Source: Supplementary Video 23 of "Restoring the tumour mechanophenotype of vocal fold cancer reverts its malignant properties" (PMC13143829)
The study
The authors compare non-cancerous (NC) cells, the immortalised human keratinocyte line HaCaT, with patient-derived vocal fold cancer cells from an early (T1) and an advanced (T3) tumour. They ask how adhesion to matrix and to neighbouring cells, and mechanical forces, relate to cell behaviour.

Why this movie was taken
It belongs to a set of monolayer films in which each cell type receives control IgG or antibodies blocking integrin α3, α6, α3 plus α6, or β1. Here NC cells form a monolayer on plastic coated with collagen I and fibronectin, in medium with the β1-integrin blocking antibody mAb13 (10 µg/ml). Single panel, label-free greyscale transmitted-light imaging on an Incucyte S3, ×20 as stated; no fluorescent marker. One image every 10 min for a stated 24 h; the printed clock runs from 0d 0h 0m to 0d 22h 40m in the last usable frame. No scale bar. The IgG control is a separate movie.

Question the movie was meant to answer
How do the cells in this sheet move, individually and relative to their neighbours, over about a day with β1 integrin blocked?

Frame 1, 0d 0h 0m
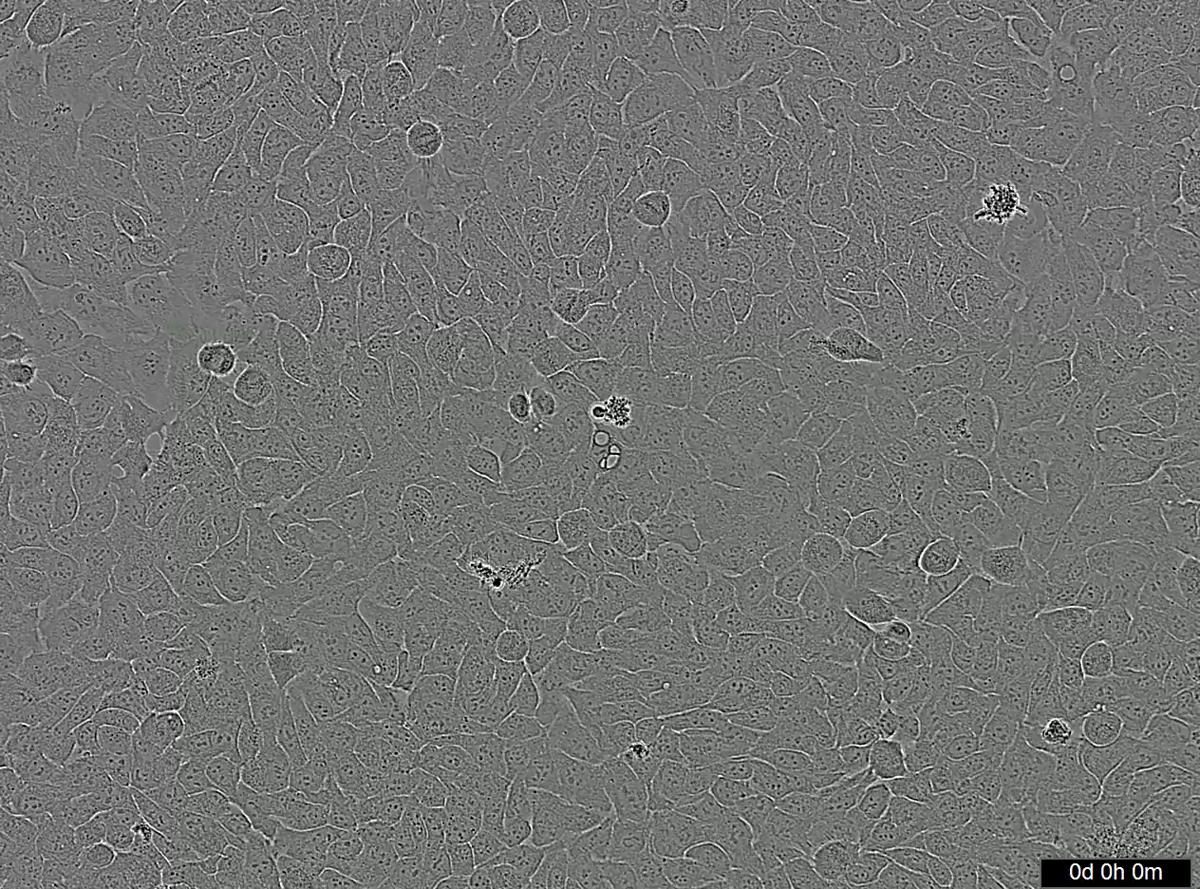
HaCaT keratinocytes form a sheet held together by two kinds of adhesion. In keratinocytes generally, cadherin junctions and desmosomes couple neighbours and carry actomyosin tension between them, while integrins grip the matrix below. β1 pairs with α2 to bind collagen I, with α5 to bind fibronectin, and with α3 to bind the laminin-332 that keratinocytes deposit themselves. mAb13 favours the inactive β1 conformation, so it should weaken these links and the traction they support. It leaves α6β4 and αv integrins available, so the cells need not detach. The experiment asks whether cells in a packed sheet then stay locked among their neighbours, slide past them, or flow together.

At the start the sheet is essentially confluent and still spread. Polygonal cells with visible nucleoli abut along thin refractile borders, with few if any gaps. Cells toward the left edge are broader and flatter, so density and perhaps tension are uneven. Scattered round cells with sharp outlines are probably in or entering mitosis, and one close rounded pair looks like new daughters, so the sheet is probably proliferating. A few granular, fragmented clusters are probably dead cells or remnants on the sheet. No general rounding or retraction is evident; a single frame cannot show motion.

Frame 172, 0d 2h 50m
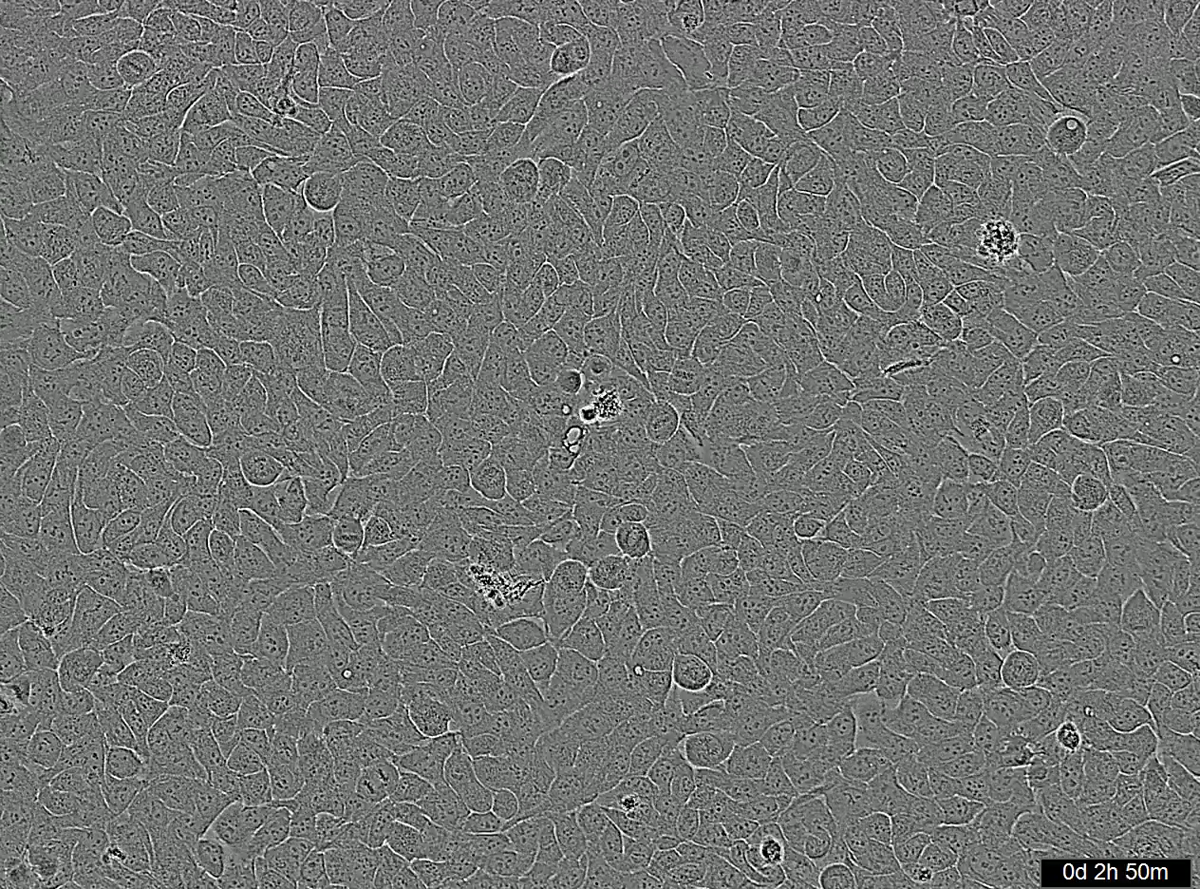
The sheet is drifting as a loose collective without coming apart. It stays confluent and spread after nearly three hours in mAb13, so the remaining adhesions and cell junctions are enough to hold it. The cells themselves shift by about 0.7 cell diameter, mostly in one direction: toward the left edge over most of the field, and downward near the upper right. The IgG control film flows roughly twice as far and more uniformly over the same hours, so traction through β1 could contribute to sheet flow, though each condition here is one field. Dead clusters follow the cells only partly: those near the centre barely move while cells around them slide past. Broad cells toward the left edge have given way to more compact ones, probably through this inflow, division or both.

Proliferation continues. One round cell becomes a paired body within 20 min and then blends back into the sheet, as expected of division and daughter respreading, which locally pushes on neighbours. A dark spindle-shaped profile right of centre resolves by 10 min into a dark two-part cell, possibly dividing, and a granular body beside it. That body narrows to a sliver by about 1h 20m and turns between frames, so it is probably a flat fragment lying on the sheet.

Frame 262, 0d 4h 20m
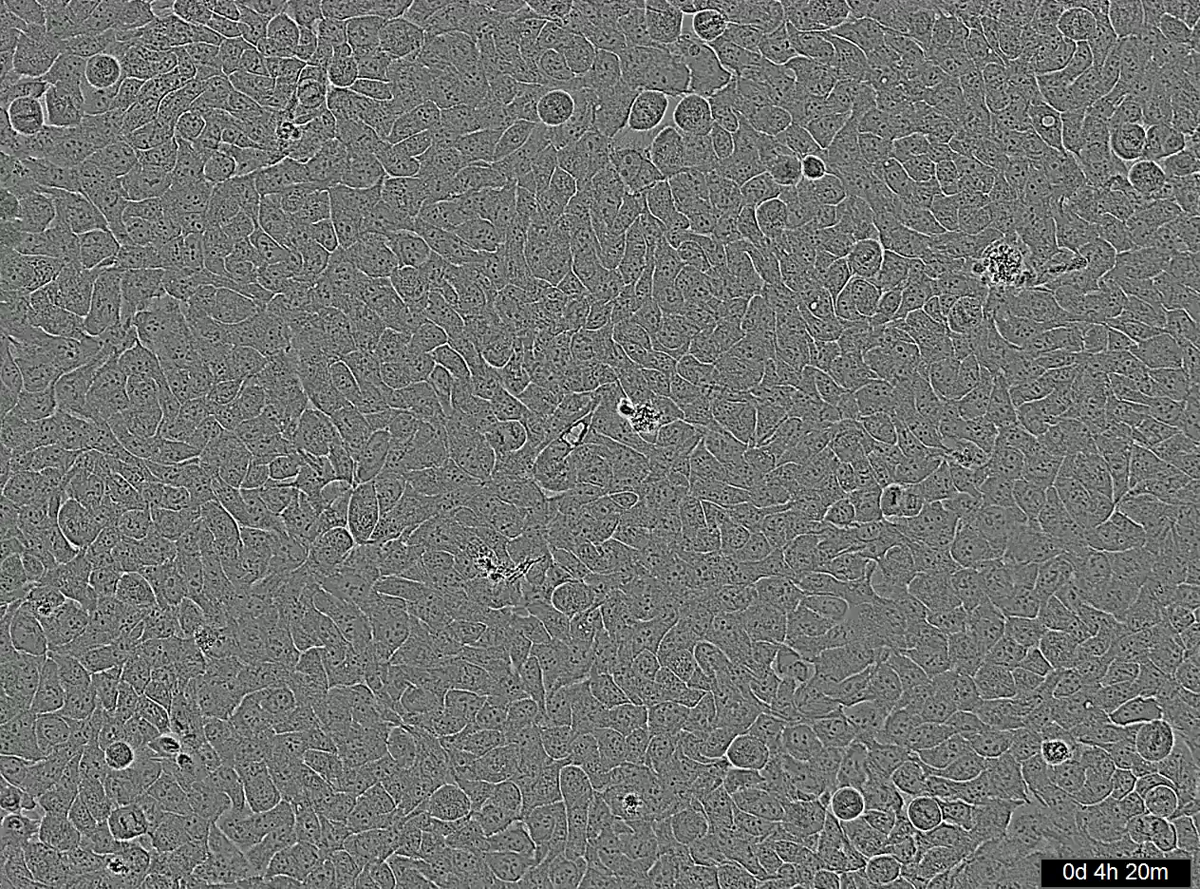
The sheet keeps dividing and rearranging, and its early drift fades into disordered local motion. Cells now shift only about a quarter of a cell diameter in 90 min, with no shared direction. Just below a granular dead-cell cluster left of centre, one cell is oval and dark at 3h 30m, round at 3h 50m and two small daughters at 4h 0m. By 4h 20m they have blended back in. Daughters therefore respread quickly in mAb13, probably using αv integrins, residual β1 function and pull from neighbours' junctions. Elsewhere, aligned or separating chromosomes in rounded cells confirm mitosis. In the upper centre, small bright-edged spaces are just appearing between several cells that have rounded together by 4h 20m.

The central dead cluster, nearly still earlier, now drifts about a cell diameter rightward and away from a bright-edged body that had been beside it. The cells around it do not follow, so it is slipping over them.

The dark sliver travels roughly four cell diameters, mostly between 3h 0m and 3h 50m, and reaches the upper-right cluster. This supports a loose body moving over the sheet, and makes it a poor tracer of flow.

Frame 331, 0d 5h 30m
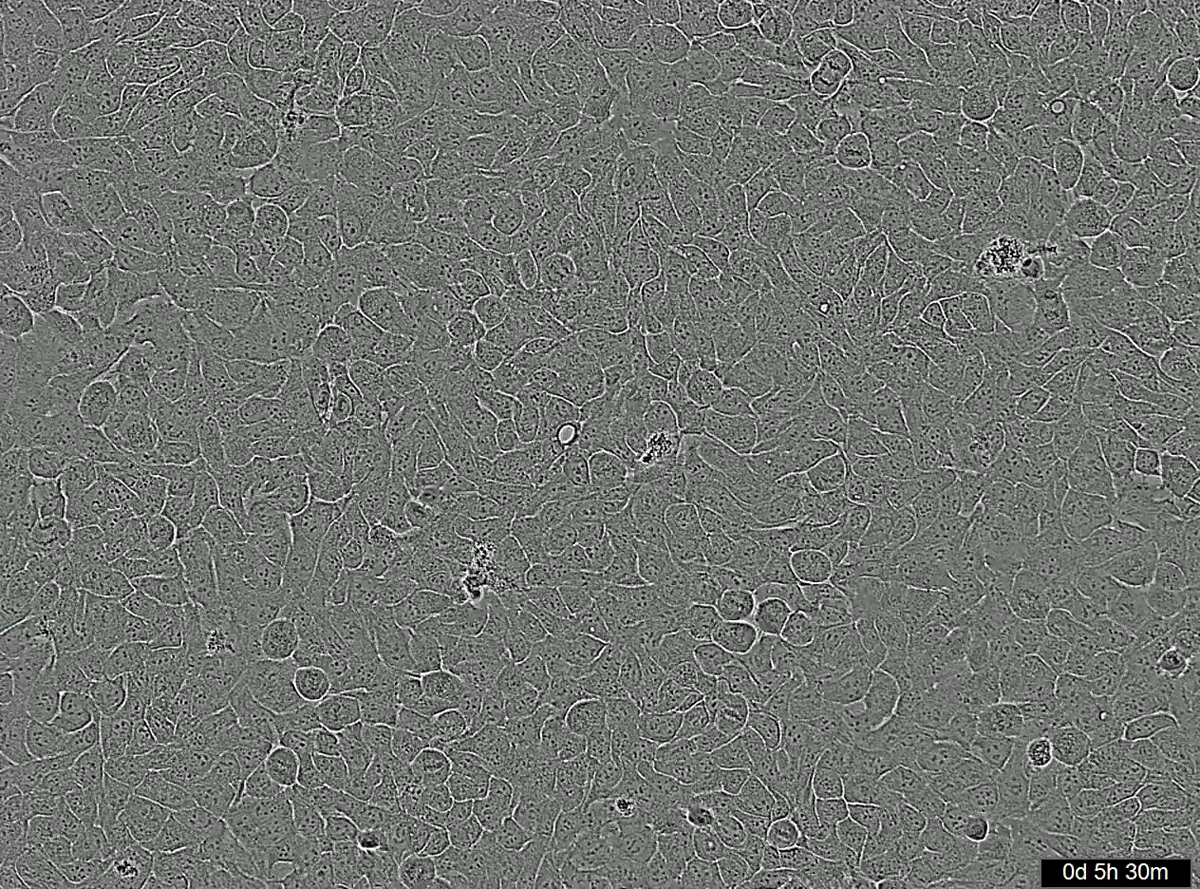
The sheet can open a gap about the size of a cell and repair it within an hour. In the upper centre, bright-edged space widens between about four rounded, probably mitotic cells from 4h 20m to 4h 40m. It is a clear polygon at 4h 50m and rounder and largest at 5h 0m. By 5h 10m a thin, smooth sheet with a straight edge has advanced from one side, leaving a smaller opening; by 5h 20m only a narrow remnant is left, and by 5h 30m cells cover the site. Rounding probably withdrew local coverage, and neighbours' tension may have widened the gap. Lamellar spreading looks like the main closing process, with a possible contribution from actomyosin at the rim. Enough adhesion therefore remains in mAb13 for spreading onto bare substrate.

Division continues: the round cell left of that site becomes a pair at 4h 30m. The central dead cluster drifts down and right by nearly a cell diameter while the nearby bright-edged body stays almost still; the cells beneath move far less, so the cluster is probably slipping.

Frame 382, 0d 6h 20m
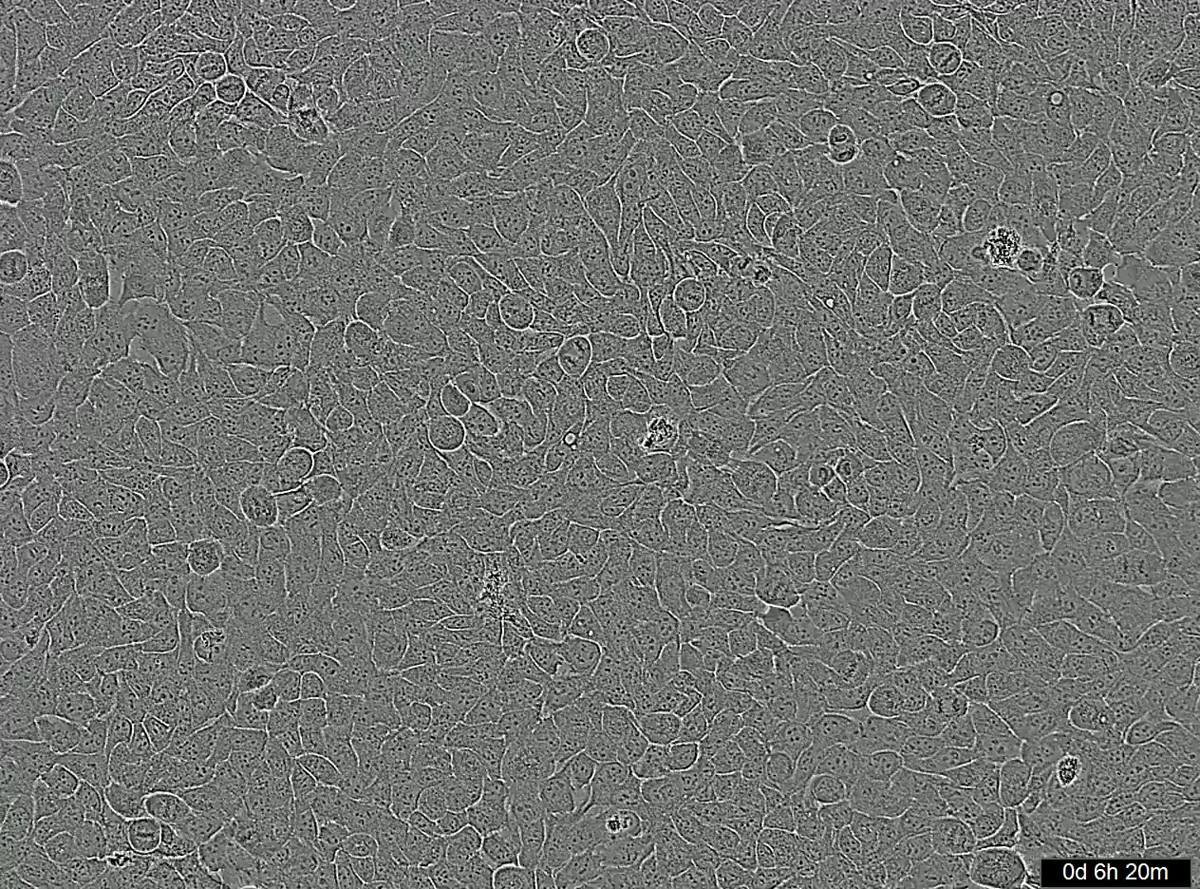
The sheet again opens where mitotic cells round up together, supporting mitotic rounding as a source of transient gaps. Beside the upper-right dead-cell cluster, about four neighbours are rounded by 5h 50m and a bright-edged space separates them. The uppermost is a small dark pair by 6h 0m that soon blends away. By 6h 20m two round cells still hold aligned chromosomes, while thin, smooth material has partly covered the space. Cortical contraction probably drew these cells inward faster than neighbours could cover the substrate; lamellae and respreading daughters are probably now refilling it.

Mitosis progresses from rounding to chromosome separation in mAb13. Left of this group, a cell already round at 5h 30m shows a metaphase plate from 5h 50m to 6h 10m and two chromosome masses at 6h 20m. Below, another divides by 6h 10m and its daughters lose their dark outlines within about 10 min. Residual or non-β1 adhesion plus junctional pull could support this respreading.

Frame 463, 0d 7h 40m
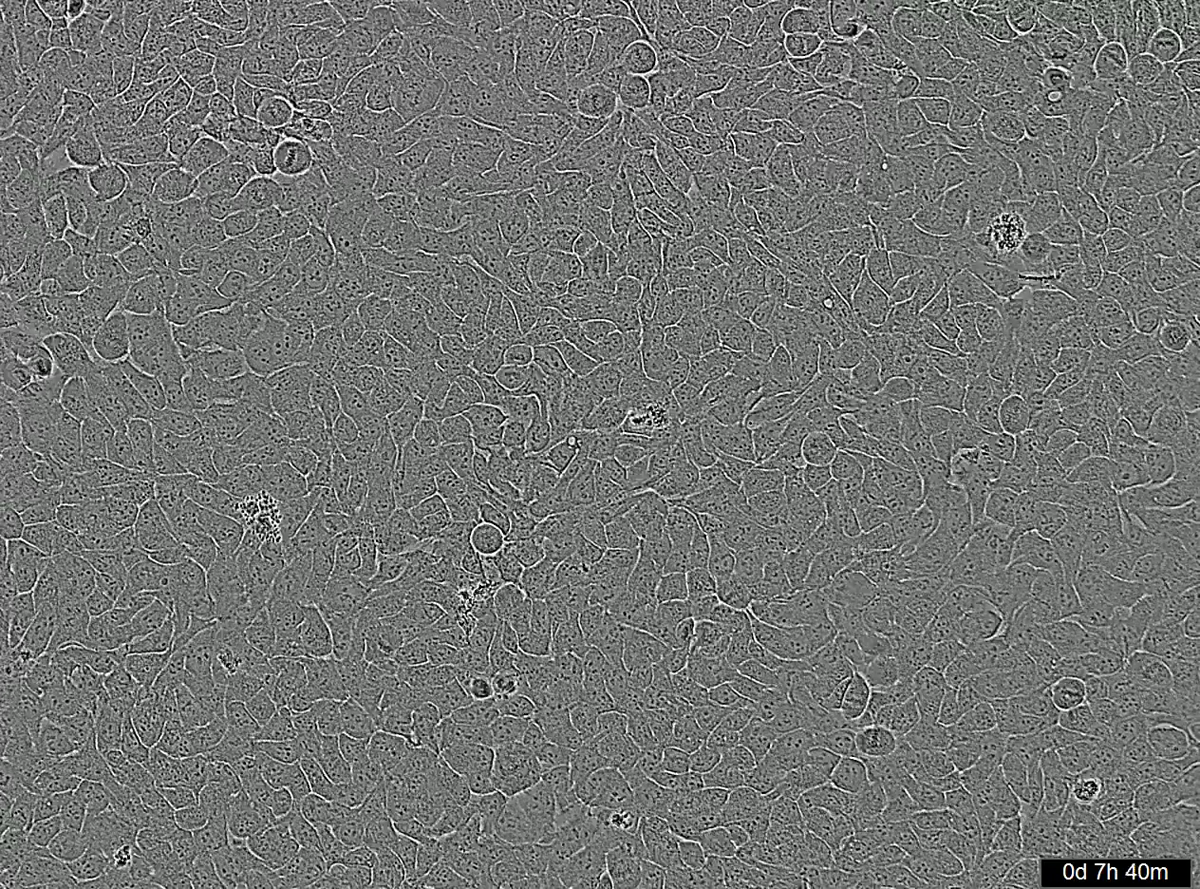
The sheet keeps dividing, and dead material appears on it. Left of centre, a cell that was already round at 6h 20m stays round through 7h 10m, is two small dark daughters at 7h 20m, and is flattening by 7h 30m, a normal course for division here. At 7h 40m a granular, fragmented cluster broader than those daughters suddenly covers the site. Debris that landed fits this best because the cells beneath had already begun to spread, although abrupt death of a daughter remains possible. No gap opens around it.

Other divisions complete normally. Left of the upper-right dead cluster, two nearby rounded cells split in turn, one by 7h 10m and the other by 7h 20m, and both pairs have blended in by 7h 40m. In the upper left, another cell holds its metaphase plate from about 7h 0m to 7h 40m. The two metaphase cells right of the dead cluster are no longer rounded, and their gap is largely covered. The thin, smooth patches near the left edge have also mostly filled, consistent with continued spreading in mAb13.

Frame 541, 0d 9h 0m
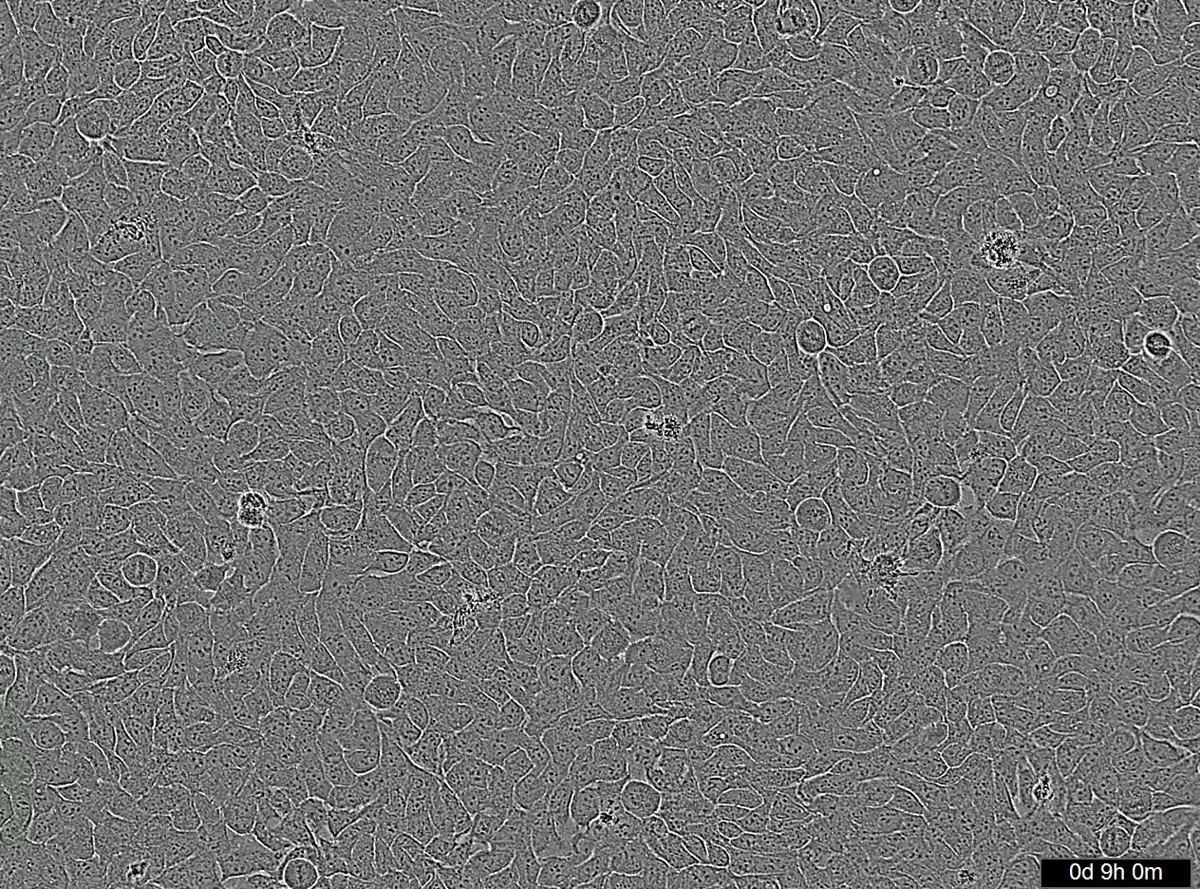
The sheet keeps covering itself while division continues and dead material collects on it. At the left edge, two neighbouring cells are round side by side at 7h 50m to 8h 0m, with smooth, thin areas around them. By 8h 20m both have lost their round outlines, and by 9h 0m textured cells cover the site. This further case of paired rounding fits transient mitotic contraction followed by spreading, though I cannot resolve the daughters here. Below centre, the small dark pair flattens into the sheet by 8h 0m, as respreading daughters would. Near the right edge, a cell already round at 7h 20m has not divided; it becomes darker and more refractile and stays round through 9h 0m.

The left-of-centre dead cluster condenses into a compact, bright-rimmed body by about 8h 30m and stays nearly in place; loose fragments may have been shed or engulfed. Another granular patch appears right of centre at 7h 50m over cells that were flat, without preceding rounding, so landed debris is more likely than local death. The lower-right cluster drifts left by about a cell diameter while cells and the clusters nearer the centre barely move, so it is probably slipping.

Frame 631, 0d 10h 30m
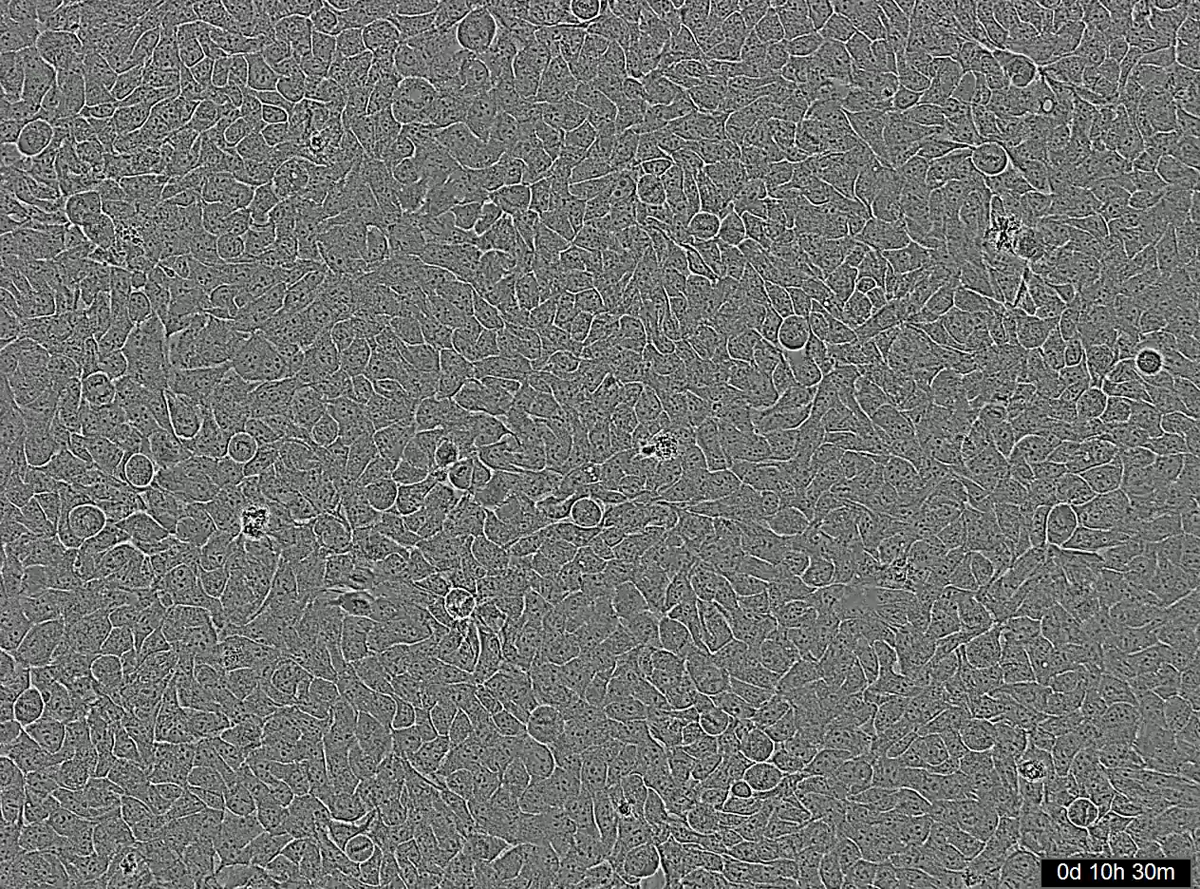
Paired rounding again opens a gap, and the sheet still repairs it after ten hours in mAb13. Just above the granular patch right of centre, a small smooth space at 9h 0m widens to about a cell area by 9h 30m as nearby cells round up, and is largely covered by 10h 0m. Opening and closure each take about half an hour, consistent with mitotic contraction followed by lamellar spreading. Left of the upper-right dead cluster, a cell round at 9h 30m is a pair by 10h 0m and has blended in by 10h 10m.

A refractile round cell near the right edge behaves differently: round since at least 7h 20m, it is still undivided more than three hours later. A bar across its interior at times resembles a chromosome plate, so it may be stalled in mitosis, though it could be dying or weakly attached.

At the dead cluster below left of centre, a smooth round outline of cell size appears around the granules from about 10h 10m, with thin neighbours radiating from it. A living cell rounding up beneath the debris fits this best; extrusion of a corpse is less likely. The patch right of centre fades by 10h 30m, so its debris was probably shed, dispersed or engulfed. The dark sliver separates from the upper-right cluster, supporting its identity as a loose body.

